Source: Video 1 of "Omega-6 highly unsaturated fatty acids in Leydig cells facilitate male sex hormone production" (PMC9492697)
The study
The authors use mice lacking FADS2, a desaturase needed to make highly unsaturated fatty acids, to ask what these lipids do in the testis, chiefly in the hormone-producing Leydig cells. They also examine testis weight, sperm count, sperm shape and sperm motility.

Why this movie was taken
It shows live sperm from FADS2+/+ (wild-type) mice; a companion movie shows sperm from FADS2−/− mice. It is a single greyscale panel in which sperm appear bright on a dark background. No fluorescent marker or dye is mentioned. The field also holds many small bright dots and some faint ring shapes that the paper does not identify. The file has 900 frames. The paper text gives no microscope settings, sperm preparation, frame interval or scale, and no clock or scale bar is visible in the first and last frames. Mice in the study were generally fed a defined AIN-93G diet after weaning; this is not stated for this movie specifically.

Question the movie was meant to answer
How, if at all, do sperm from wild-type mice move?

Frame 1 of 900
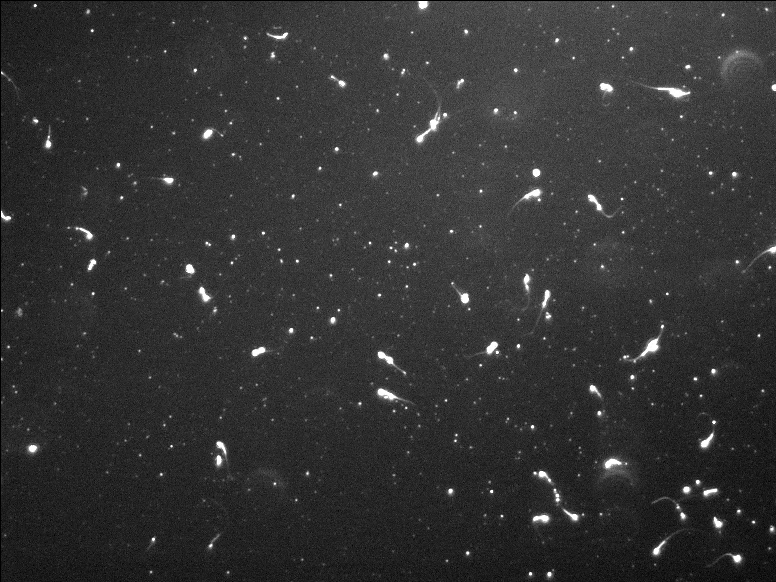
These are mouse sperm, each a compact nucleus-carrying head joined to a flagellum. From other work, mitochondria wrap the midpiece, and dynein motors along the axoneme burn ATP to slide microtubule doublets. Because the doublets are tethered at the base, sliding becomes bending, and bends travelling toward the tail tip push the cell forward. Calcium and bicarbonate, acting through cAMP, set how hard the tail beats. The flagellar membrane is normally rich in highly unsaturated lipids, which FADS2 helps make, so these wild-type cells give the baseline for sperm lacking the enzyme.

Several dozen sperm lie scattered at many orientations, without large clumps, though a few touch or overlap. Heads and proximal tails appear bright, probably from scattered light, while the thin distal flagella fade, so a tail that looks short need not be broken. Some flagella hold a smooth arc or shallow S, as a beating tail would, but a stiff, immotile tail can also be curved; one frame cannot separate these. Several cells carry a second bright swelling behind the head, possibly a retained cytoplasmic droplet or a folded midpiece. The small dots are unidentified, perhaps debris or lipid droplets, but useful: if they stay put while sperm move, the flagella rather than fluid flow are responsible.

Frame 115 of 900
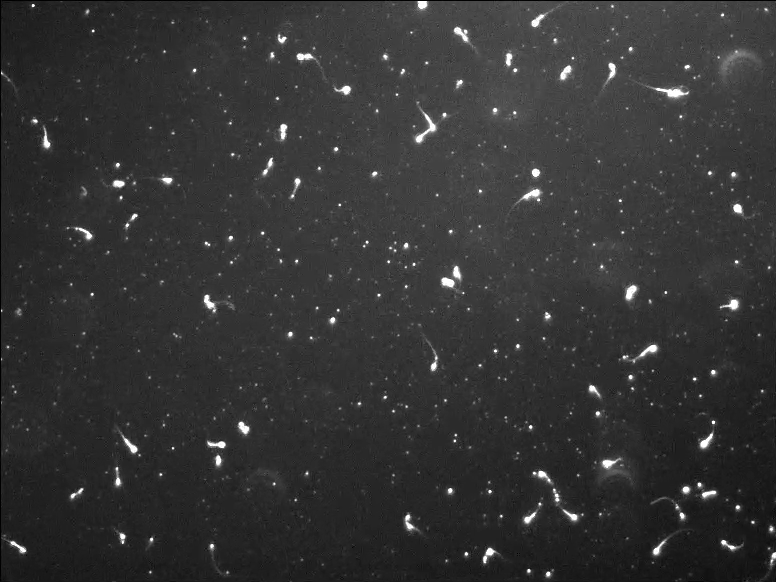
Many of these wild-type sperm are swimming under their own power: cells cross the field in different directions while the small dots between them stay put. That rules out bulk flow as the main cause. One sperm can be followed from beside the V-shaped cell down through the central field, travelling head-first along a nearly straight path with its flagellum trailing. Such sustained progress implies dynein-driven bends running tailward, with ATP supply keeping pace, although the molecules are not visible here. Speed cannot be given without a frame interval or scale.

The population is mixed. The arched sperm beside the large bright dot and several cells in the lower-right group hold their positions and almost the same posture, so they are probably stuck, inactive or dead. Others beat without travelling. A cell near the left edge pivots slightly with its head nearly fixed, and farther down on the left another sweeps its tail widely around a fixed head beside a resting body; in other work mouse sperm tether to glass or each other by the head in this way (PMC4354980). The V-shaped cell has two tails, so it is probably two overlapping sperm; one tail swings by roughly 50° while the bodies stay put. Double bright bodies occur in many swimmers, so some may be beating, bent midpieces rather than retained droplets.

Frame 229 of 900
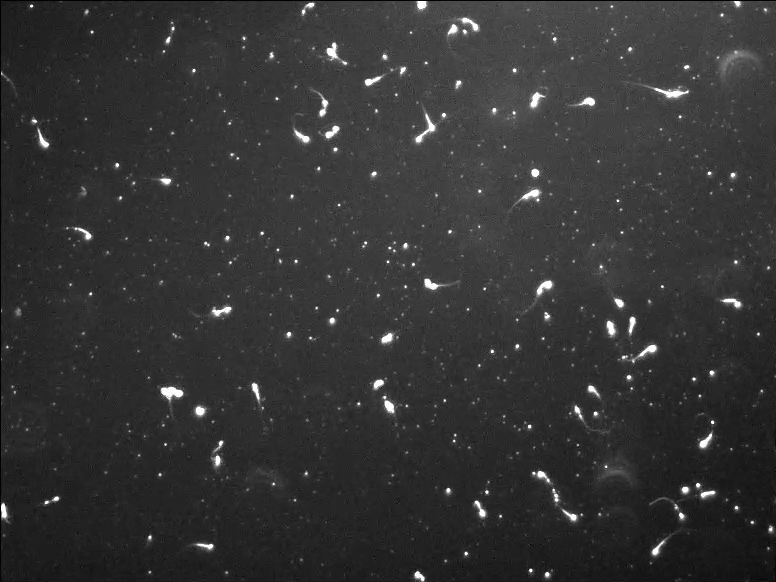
The wild-type flagella sustain steady propulsion: one sperm crosses from near the lower edge into the centre-right field, covering similar distances between successive views, its tail trailing. Its path bends gently to one side, so its beat is probably somewhat asymmetric; a nearby surface could add to this. Its second bright body shows in most views, at much the same distance behind the head. That fits a structure fixed on the flagellum, such as a retained droplet, though a bent midpiece is not excluded.

Another sperm, beside the faint ring in the lower-right group, first stays nearly in place while its tail changes posture, then moves away head-first. Staying put therefore need not mean a dead axoneme; its head was probably held briefly by the glass, or its beat gave little thrust. The earlier note made this group sound too inactive: the third arm of its three-armed cluster was a separate, beating sperm, and it has also left. The arched sperm and several neighbours still hold their places and postures, so the mixed population persists.

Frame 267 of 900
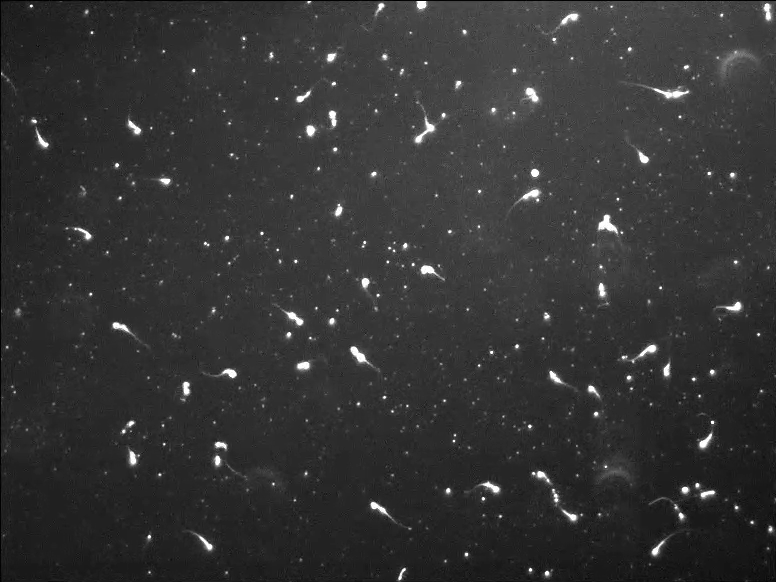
Wild-type flagella turn side-to-side bending into net forward travel. A sperm left of centre advances slowly and evenly head-first while its head tips one way then the other and its tail passes through an arc and an S-shape. This is expected when bends run tailward: the head recoils against each bend, but the sideways pushes largely cancel. Another sperm leaves the group beside the V-shaped cell and swims past the stationary dots, while a third moves the opposite way with its tail trailing.

Beating and progress can separate. The sperm near the centre drifts slightly, then holds its place as its tail straightens and hooks, and one near the right edge swings around an almost fixed spot. In the lower left, the tethered sperm still points its tail first one way and then another around a fixed head. Their axonemes are probably active, with thrust lost to head attachment or a strongly one-sided beat. The arched cell stays unchanged. The V-shaped one keeps its place.

The third swimmer shows two bright bodies in several views, so a retained droplet remains possible there too.

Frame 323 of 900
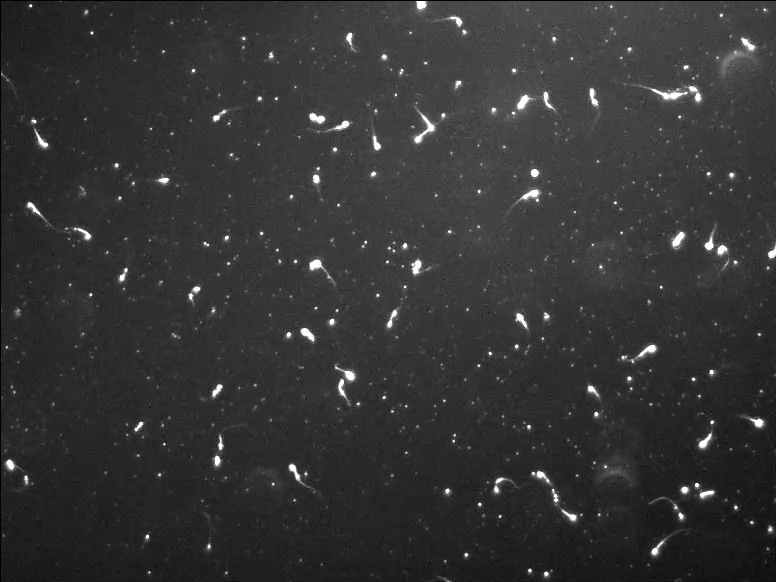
The wild-type flagella keep driving their cells in independent directions, and close encounters seldom stop them. Beside the right-hand group, the bright pair was two overlapping sperm: they separate and swim the same way at similar rates, diverging slightly, so they were not fused or firmly stuck together. In the left-central field, two swimmers cross closely and both carry on. The swimmer farther left advances evenly, tail trailing, past a motionless sperm without displacing it, which suggests that the resting cell is held to the glass.

Activity without travel also persists. A sperm left of the beaded chain in the lower right stays put while its body axis nearly reverses, head and tail exchanging sides. A stuck, inactive cell would not turn like this; in other work, mouse sperm loosely tethered by the head spin because their beat is one-sided (PMC4354980), and that is probably what is happening here. The arched cell remains unchanged. The V-shaped pair keeps its place, but one of its two tails sways from view to view, so that cell is held rather than dead.

The separating pair adds a third explanation for some double bright bodies: two overlapping heads, besides a bent midpiece or retained droplet.

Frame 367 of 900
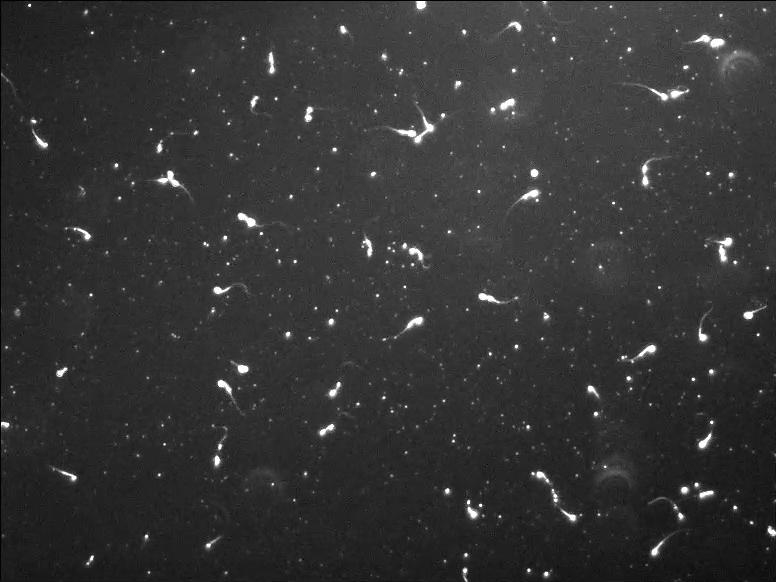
Contact seldom captures these swimming wild-type sperm, but it creates short-lived groupings. The touching pair in the lower centre comes apart; one member then crosses a third sperm, and both continue in opposite directions, their tails trailing. Near the right edge, one sperm leaves as another arrives and stays against a neighbour through several views, so some contacts do last. Two new meetings have just formed: one swimmer has reached the V-shaped cell and another a motionless sperm on the left. Their outcomes are not yet visible.

Two left-central sperm advance steadily side by side while their heads rock, so tail bending still yields forward travel. One shows a second bright body in most views, often tilted across its path. This favours a droplet or bent midpiece over two passing heads.

The cell among the central dots re-orients without travelling. The axis-reversing sperm left of the beaded chain creeps sideways, so my "stays put" was too strong: any attachment is weak or intermittent. The arched cell remains unchanged.

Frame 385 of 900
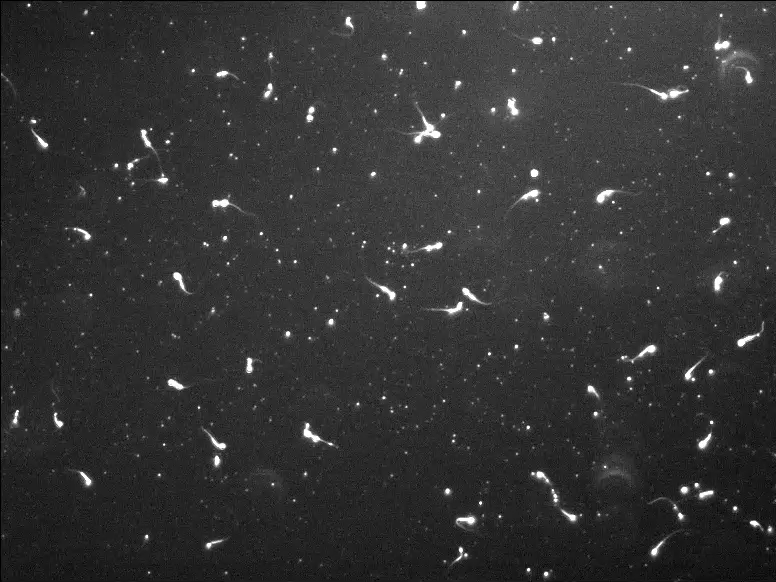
These wild-type sperm keep swimming after most encounters. The swimmer that met the motionless left-hand sperm has passed it and heads away, leaving the resting cell in place. The one that reached the V-shaped cell slides across it with its tail trailing; its head is now on the far side, still touching. Near the right edge, the touching pair has drawn apart; if this is the pair I described as lasting, its contact was only slower to end. Contact therefore seems weak relative to flagellar thrust, although two new meetings, in the centre and below it, are unresolved.

The cell among the central dots hooks, extends, hooks again and extends while staying there. Repeated bending in both phases favours a working axoneme that is tethered or poorly directed, rather than a stiff tail turning passively. Its neighbour instead advances out of the dots while its tail bends. In the left-central field, the double-bodied swimmer keeps both bodies as it travels, weakening chance overlap as the explanation there. The arched cell stays unchanged.

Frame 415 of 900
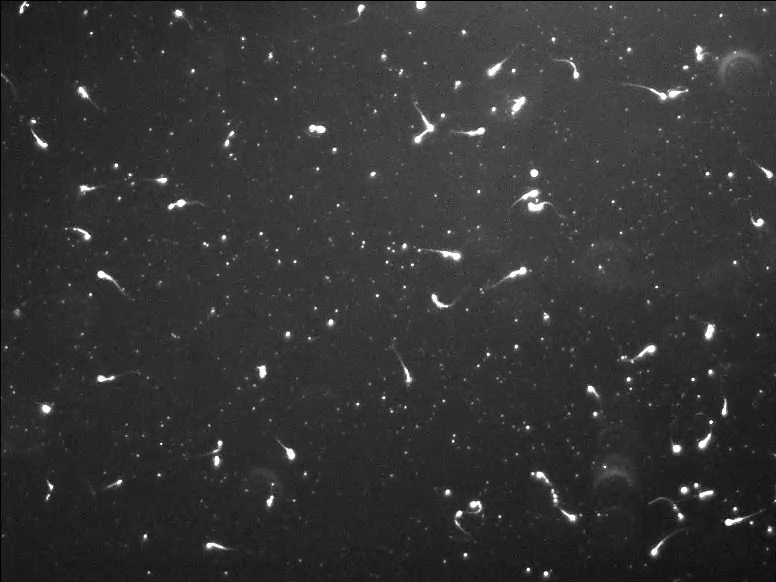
The wild-type flagella again carry most cells through contact. The two sperm meeting in the centre overlap, then separate in opposite directions, tails trailing; the pair below them also comes apart. The swimmer crossing the V-shaped cell has cleared it without displacing it. Grip between cells is therefore probably weaker than flagellar thrust.

A sperm approaching the arched cell shows how the beat is used: its body hooks, extends and tilts repeatedly while its head keeps advancing, so propulsion survives strong rocking. It now touches the arched cell, whose posture is unchanged. Another swimmer has reached the axis-reversing sperm left of the beaded chain, and the two now curl around each other; both outcomes are open.

Progress varies among swimmers. Two single-bodied left-central cells travel well over half as far again as the double-bodied one, perhaps because its extra body adds drag or its beat is weaker. The hooking cell among the central dots creeps forward, so any tether is loose and my "staying there" was too strong.

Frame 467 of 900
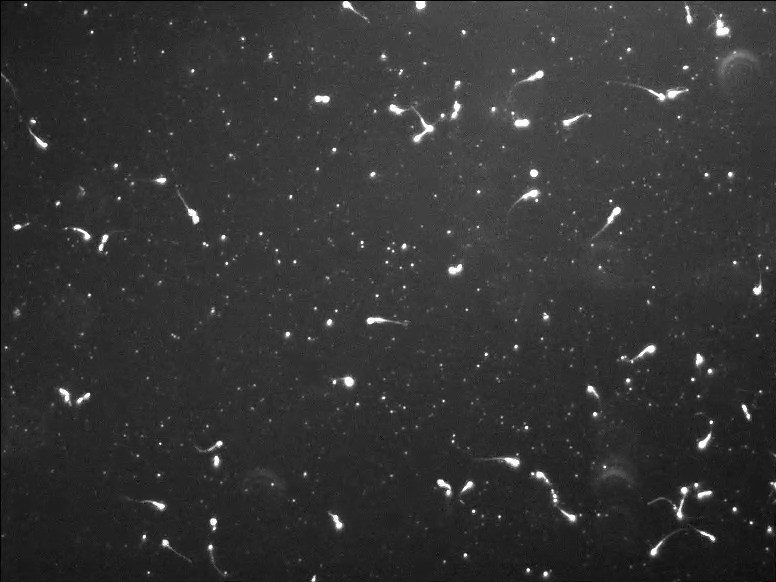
The wild-type flagella keep producing travel through alternating bends. A central sperm advances away from the small dots while its tail arcs, straightens, arcs again and straightens; its head swings with each change, as recoil would predict. A neighbour leaves the other way, also rocking.

The visitor to the arched sperm has slid off and swum on toward the V-shaped cell, tail trailing; the arched cell kept its place and posture, so it is probably inactive and held to the glass. Another swimmer is now crossing one arm of the V-shaped cell, which again does not shift. Contact can last, however: the axis-reversing sperm and its partner repeatedly curl, loop and part slightly, yet stay side by side, perhaps because weakly directed beats generate little separating thrust.

The visitor shows two bright bodies in several views, yet travels about half as far again as the left-central double-bodied sperm. That weakens my guess that a second body slows swimming. The hooking cell re-orients repeatedly but barely advances.

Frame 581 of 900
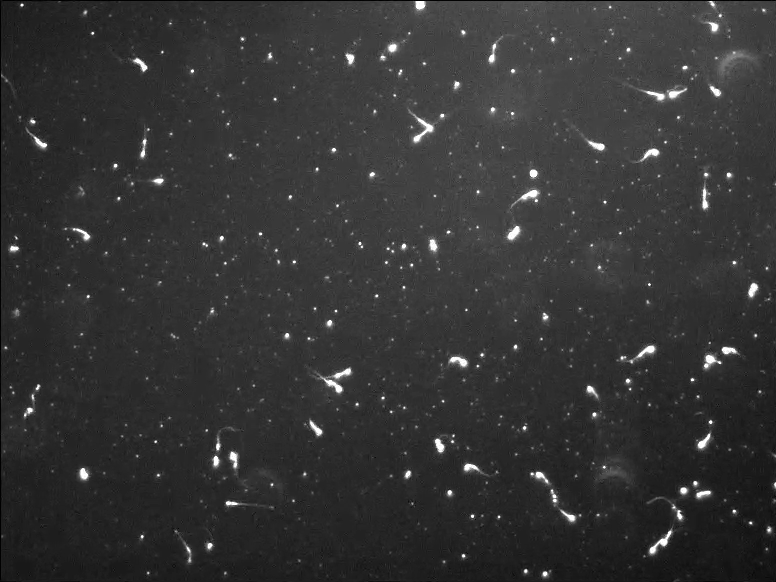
A steady flagellar beat can steer a wild-type sperm as well as propel it. One central sperm advances by fairly even steps, tail trailing, but its path keeps bending to the same side until its heading has turned well over half a right angle. A one-sided bias in the flagellar bends would do this. In other work, mouse sperm that roll about their long axis average out such a bias and swim straight, while those that do not roll follow circles (PMC4354980); the glass could also turn the cell. The hooking cell above it bends and straightens again but makes only slow net progress, so its beat is probably poorly directed or weakly tethered.

Two swimmers, including the left-central double-bodied one, converge and cross, and both heads keep moving ahead while their tails overlap. The companions left of the beaded chain appear to have parted, so that contact was only longer-lived, although newcomers there make identities uncertain.

The swimmer on the V-shaped cell has gone and another has passed the arched cell, which stays unchanged. The V-shaped pair is not displaced, though one of its tails still moves slightly. The movement remains sustained but mixed.

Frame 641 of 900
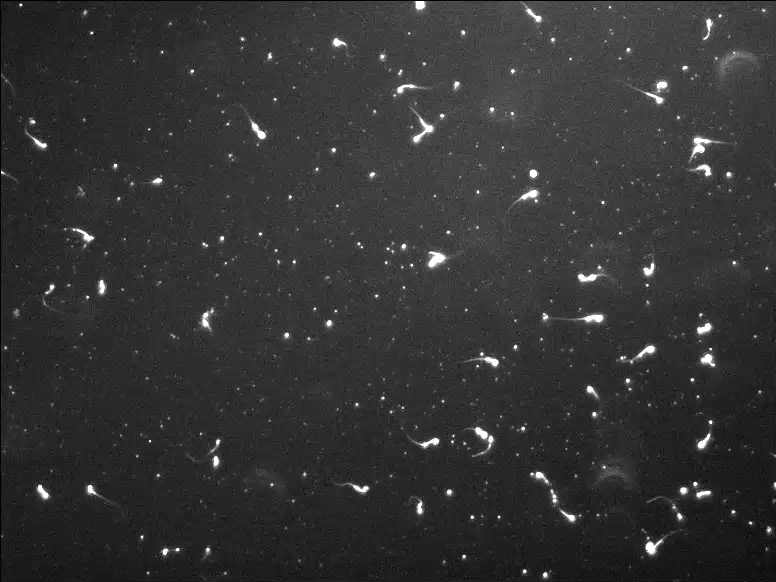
A sperm that had rested from the start now becomes active. In the resting pair toward the upper right, the member with the coiled tail turns abruptly, partly uncoils, and then keeps changing posture while its neighbour stays put. No swimmer is touching it at that moment, although one has just passed close by. Its axoneme was therefore probably live but held or idle, so stillness here need not mean death.

The wild-type flagella elsewhere still provide steady thrust, but turn it into travel unequally. One sperm crosses the centre-right field in fairly even steps, tail trailing, on a gently bending path. A double-bodied sperm leaving the arched cell covers only about half that distance before meeting the hooking cell among the central dots. Another double-bodied swimmer heading the opposite way keeps pace with the fast one, so a second body alone cannot explain slowness.

Heading can also change abruptly. Of two sperm swimming one behind the other toward the right edge, the leader curls sharply and turns, the follower closes the gap, and a third arrives from the side. A one-sided bend, or the encounter, could cause the turn.

The crossing pair has separated. Two lower-centre sperm instead meet and stay together through several views. The arched cell remains unchanged and the V-shaped pair keeps its place.

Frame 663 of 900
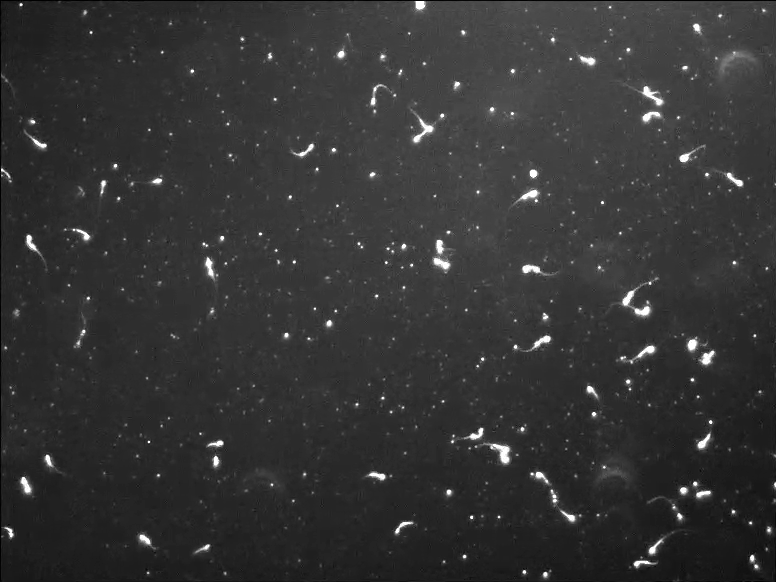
Wild-type sperm continue to meet and usually part, with the outcome probably depending on how well each beat is directed. The three cells near the right edge disperse along different paths, one swimming up to the upper-right resting pair, so the leader's turn did not trap it there. In that pair, the newly active sperm has moved across its neighbour's body and keeps reshaping. In the right-centre field, a sperm approaching head-first meets another crossing its path; their bodies now overlap and the outcome is open. Contact persists where net travel is small: the hooking cell and its visitor tumble together among the central dots, and the lower-centre pair re-orients and drifts without parting. Weakly directed beats or mild adhesion could explain both.

A double-bodied swimmer advances evenly while its head rocks and its flagellum changes curvature, so alternating bends still give net thrust. A neighbour swings through wider tilts with similar net progress, so strong rocking need not prevent travel. The arched cell shows no change, which fits an attached, inactive sperm. The V-shaped pair also stays in place, but its swaying tail shows attachment without inactivity.

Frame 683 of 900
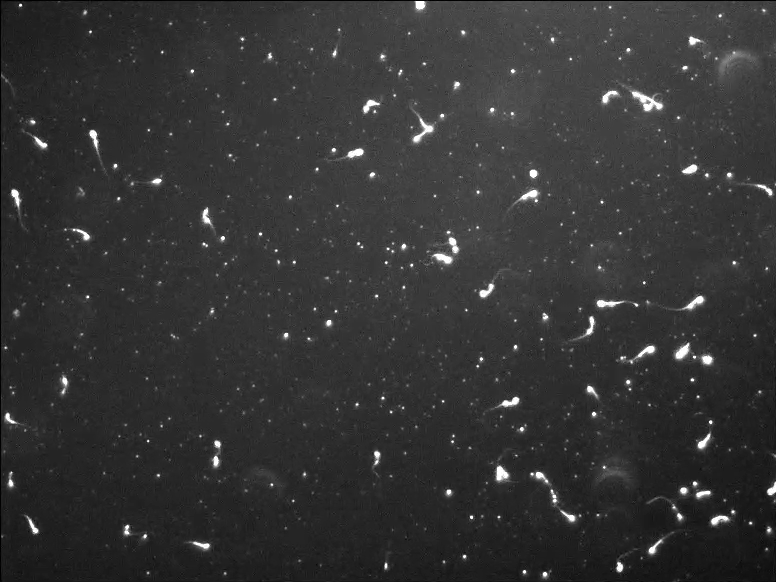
The wild-type flagella generate enough thrust to pull most cells free of contact. In the right-centre field, the overlapping pair separates quickly, then the two heads swim opposite ways with their tails trailing back toward each other, so any adhesion there was brief. A similar exchange occurs at the resting sperm toward the upper right: a newcomer swims in and overlaps it while the earlier visitor departs. The resting cell stays there, and so does its newly active companion, which lies across its midpiece; that contact is lasting.

The swimmer heading away from this right-centre pair hooks, extends and hooks again yet keeps advancing, as expected if alternating bends largely cancel sideways. In the lower centre, one sperm turns and leaves, but the two below it keep reshaping around nearly the same spot. The hooking cell and its visitor also tumble on without parting. These lasting contacts again accompany little travel, supporting poorly directed beats or mild adhesion without separating them. The arched cell remains unchanged and the V-shaped pair holds its place.

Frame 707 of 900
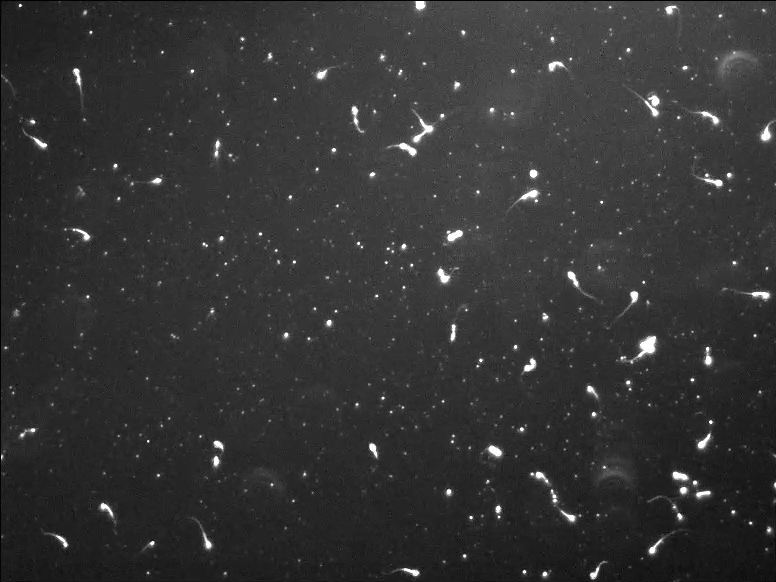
Even the longer-lived contacts between these wild-type sperm now give way, so any adhesion was probably weak and reversible. In the lower centre, one member of the tangled pair straightens, its tail extending, and moves off, while its companion stays near the original spot. The hooking cell and its visitor also draw apart, one remaining among the central dots. These slow escapes favour poorly directed beats over firm binding, although entangled tails could also have delayed them.

Encounters may also redirect travel. In the right-centre field, two swimmers meet and lie alongside each other; one stalls and curls before heading off on a new course, while the other swings round and leaves a different way. Steric contact, hydrodynamic coupling or a spontaneous one-sided bend could explain the turns.

At the resting sperm toward the upper right, two cells swim away in opposite directions, but its active companion stays against it, and the resting sperm's axis has been turned, perhaps by that neighbour's pull. A swimmer has meanwhile reached a resting sperm in the right-centre group and still overlaps it. The arched cell remains unchanged; a swimmer is now approaching the V-shaped pair, which keeps its place.

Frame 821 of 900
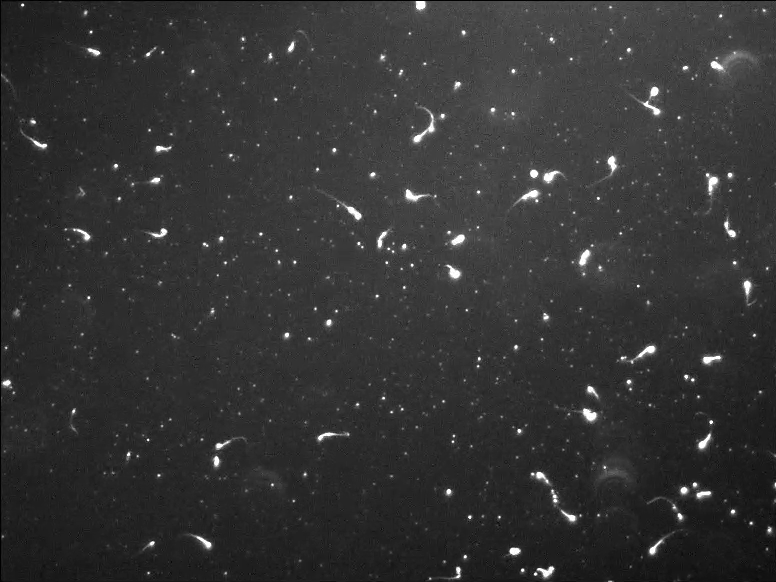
A flagellum that had only swayed slightly now beats widely. As a swimmer touches the V-shaped pair, one of its tails whips into an arc; the visitor leaves, but the tail goes on bending, swinging to the other side, folding back along its neighbour and swinging out again, while both bodies stay fixed. The touch may have freed a tail partly held by the glass, or the timing may be chance. Either way, this sperm was attached, not dead.

Elsewhere thrust is steady, but cells differ in speed and steering. The swimmer that overlapped the right-centre resting sperm pulls free without shifting it, then advances on a curving path. A neighbour covers well over half as far again in the same time, crosses an oncoming sperm near the arched cell, and both emerge apart. A third travels past the hooking cell in even steps, undeterred.

Steering bias shows most clearly below them. One sperm barely moves at first, then sets off and keeps turning to the same side through about a right angle, ending beside another resting sperm. A persistent one-sided bend could do this, though glass contact might contribute.

The hooking cell and its former visitor remain close neighbours, reshaping repeatedly with little travel, and a cell near the right edge re-orients around one spot. The arched cell alone is unchanged among these.

